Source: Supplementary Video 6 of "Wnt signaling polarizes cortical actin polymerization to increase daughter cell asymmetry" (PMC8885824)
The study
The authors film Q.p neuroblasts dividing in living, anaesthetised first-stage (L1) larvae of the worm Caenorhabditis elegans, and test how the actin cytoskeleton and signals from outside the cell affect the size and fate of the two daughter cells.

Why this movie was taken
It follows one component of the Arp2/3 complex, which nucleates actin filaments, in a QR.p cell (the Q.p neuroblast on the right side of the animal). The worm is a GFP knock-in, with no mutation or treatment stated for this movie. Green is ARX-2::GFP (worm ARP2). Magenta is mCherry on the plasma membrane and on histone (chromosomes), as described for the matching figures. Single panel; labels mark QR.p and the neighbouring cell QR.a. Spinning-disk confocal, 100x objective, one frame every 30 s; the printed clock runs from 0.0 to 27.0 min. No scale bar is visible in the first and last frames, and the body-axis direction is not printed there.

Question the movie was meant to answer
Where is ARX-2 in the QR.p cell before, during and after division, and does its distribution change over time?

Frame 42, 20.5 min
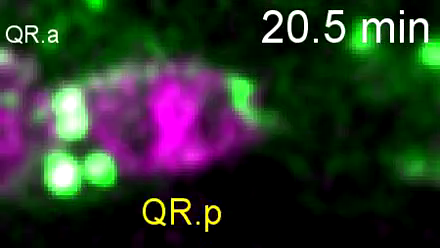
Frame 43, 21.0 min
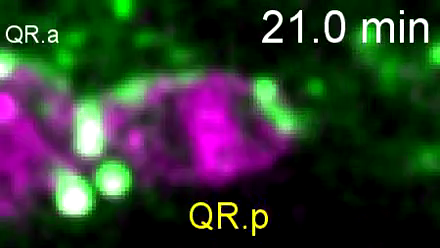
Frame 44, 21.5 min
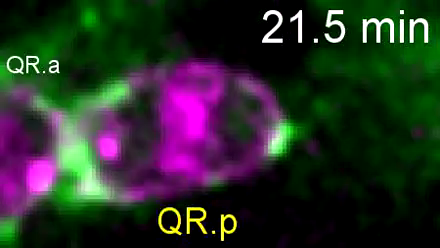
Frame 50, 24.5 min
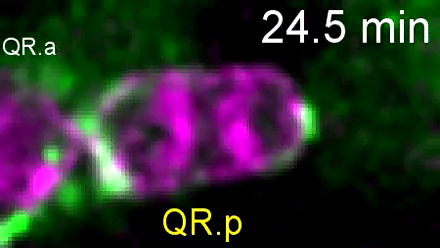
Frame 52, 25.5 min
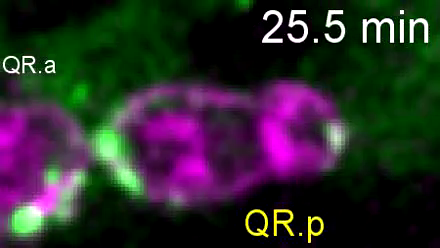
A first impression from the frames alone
The QR.a-facing Arp2/3 domain is assembled before chromatids part, so polarity may precede anaphase. Seen: from 21.5 min, ARX-2 is present on the QR.a-facing cortex in every frame shown. By 23.0 min, with chromatin only starting to fork, patches on shoulder, apex and lower corner already outline an arc like the continuous crescent at 25.0 min. Two separated sets are seen only at 24.5 min. Earlier two-pole patches (17.0-17.5 min) did not last. Enrichment on the future large side is the expected result; the less expected part is the order, with a fluctuating two-pole pattern becoming persistent on one side around or before anaphase onset. Inference: a cell-cycle switch (for example falling CDK1 activity) may stabilise a side already chosen by an earlier cue, rather than the anaphase spindle choosing it. Contact signal from QR.a could inflate the early arc.

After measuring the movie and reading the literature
Actin-nucleating crescent forms before the chromosomes separate
In one dividing worm neuroblast the actin nucleator Arp2/3 already lines the side that will become the large daughter while the chromosomes are still in one plate, which the source paper itself states and pictures.

When a Q.p neuroblast divides, its anterior daughter becomes large and its posterior daughter small and doomed. The first reader noted that Arp2/3 on the side facing QR.a, the future large side, forms an arc before the chromatids part. What would test a cause (lineage-only tagging, many anaphase-aligned cells, metaphase arrest, CDK1 change) cannot be run on these files.

The order is seen, in one ARX-2 cell. Two chromatin sets are resolved only at 24.5 min, with splitting from about 23-24 min. In 5 of 5 frames at 21.5-23.5 min, ARX-2 covers at least 96% of the facing arc, including shoulder and lower corner, which do not touch QR.a.

The switch at 21.5 min is not supported. The facing arc is bright in 32 of 32 frames from 11.5 min. Its apparent start at frame 44 coincides with a probable focus change. The far pole stays active: facing exceeds far in 22 of 26 frames before separation and 6 of 6 after, with median 1.83 just before and 2.83 after. The early bias is weaker when the contact is left out (12 of 20 frames before 21.5 min, then 5 of 6) and with narrow sectors (4 of 6 at 21.5-24.0 min).

Three of four non-mutant movies of other markers show the order. QR.p F-actin reaches A/P 2.8-3.6 about 20 min before separation, with the neighbour detached in many frames, yet falls to 1.0-1.1 at 25.5-27.0 min. QL.p F-actin rises from about 1.1-1.2 to 3.0-3.5 before separation, or 1.6-1.7 without the neighbour's half. WVE-1 agrees by eye. WSP-1 does not: it comes afterwards. Against WAVE dependence at metaphase, the wve-1 knockout movie starts with an anterior arc.

The source paper already says this: ARX-2 is 2.7-fold anterior 'from metaphase to cytokinesis', and the time-0 panel of Fig. 1g appears to be frame 44, arrowheads on both arms. Fig. S1b shows the same for QL.p F-actin. APR-1 is one-sided at -8 min in QL.p; apr-1 loss reduces F-actin A/P to about 1.5. That APR-1 sets ARX-2 before anaphase is inference.

Polarised SCAR before anaphase is known in fly neuroblasts, where it is lost at anaphase; fly sensory precursors polarise in late anaphase.

What is left as new is small: a noisy time course with a far-pole patch. The finding is right in its main point, ordinary, and its two-pole-to-one-side switch is not supported.

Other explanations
1. QR.a contact or signal from outside the cell makes the early arc: contributes at the apex, and flanks-only ratios are weaker before 21.5 min (12 of 20 frames). Against: flanks beat far in 5 of 6 frames at 21.5-24.0 min, and S4 shows the order with the neighbour detached. As sole cause about 10%; as an inflating factor about 60%.
2. Focus change makes the domain seem to begin at 21.5 min: about 75% for the apparent start; it does not explain the arc's presence.
3. CDK1 or another cell-cycle switch stabilises the side: untested. S4 polarity about 20 min early is against a switch that first creates it; a later boost is allowed (1.83 to 2.83; WSP-1 after separation). About 15%.
4. The anaphase spindle chooses the side: against the order in this movie, S4 and S5; about 3%.
5. The displaced metaphase spindle contributes: not excluded; wve-1 loss leaves spindle position unchanged, the reverse was not tested. About 10%.

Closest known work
Nearest: PMC8885824 (source, opened): same cell, movie and order. Left as new: only a per-frame time course in one cell, and the fluctuating far-pole patch.
PMC10331462 (opened, passages): Drosophila neuroblasts gather SCAR and Arp2/3-dependent protrusions apically by metaphase; same pre-anaphase polarity, but lost at anaphase, whereas in Q.p it persists.
PMC9928585 (opened, passages): Drosophila sensory organ precursors; branched actin polarised fourfold in late anaphase sets daughter size; later timing.
PMC11125515 (opened, passages): NMY-2 by phase in Q.a and Q.p; no Q.p myosin asymmetry; Arp2/3 not measured in the passages read.
PMC6168559 (not opened, search abstract only): CDK1 inactivation triggers formin-mediated F-actin in mouse oocytes; a lead only.

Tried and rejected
Persistent one-sidedness from 21.5 min: rejected (far patch peaks at 22.0 min; facing arc present earlier). Contact-only arc: rejected as sole cause, kept as an inflating factor. S4 segmentation failed at frame 10 (neighbour included; value 0.68 ignored). S5 outlines were broken in frames 2, 4, 5, 8 and 9, so only frames 1, 3, 6, 7 are used. S7, S8 and S9 were judged by eye. Fig. 1g was matched to frame 44 by eye; no figure file was available to correlate.

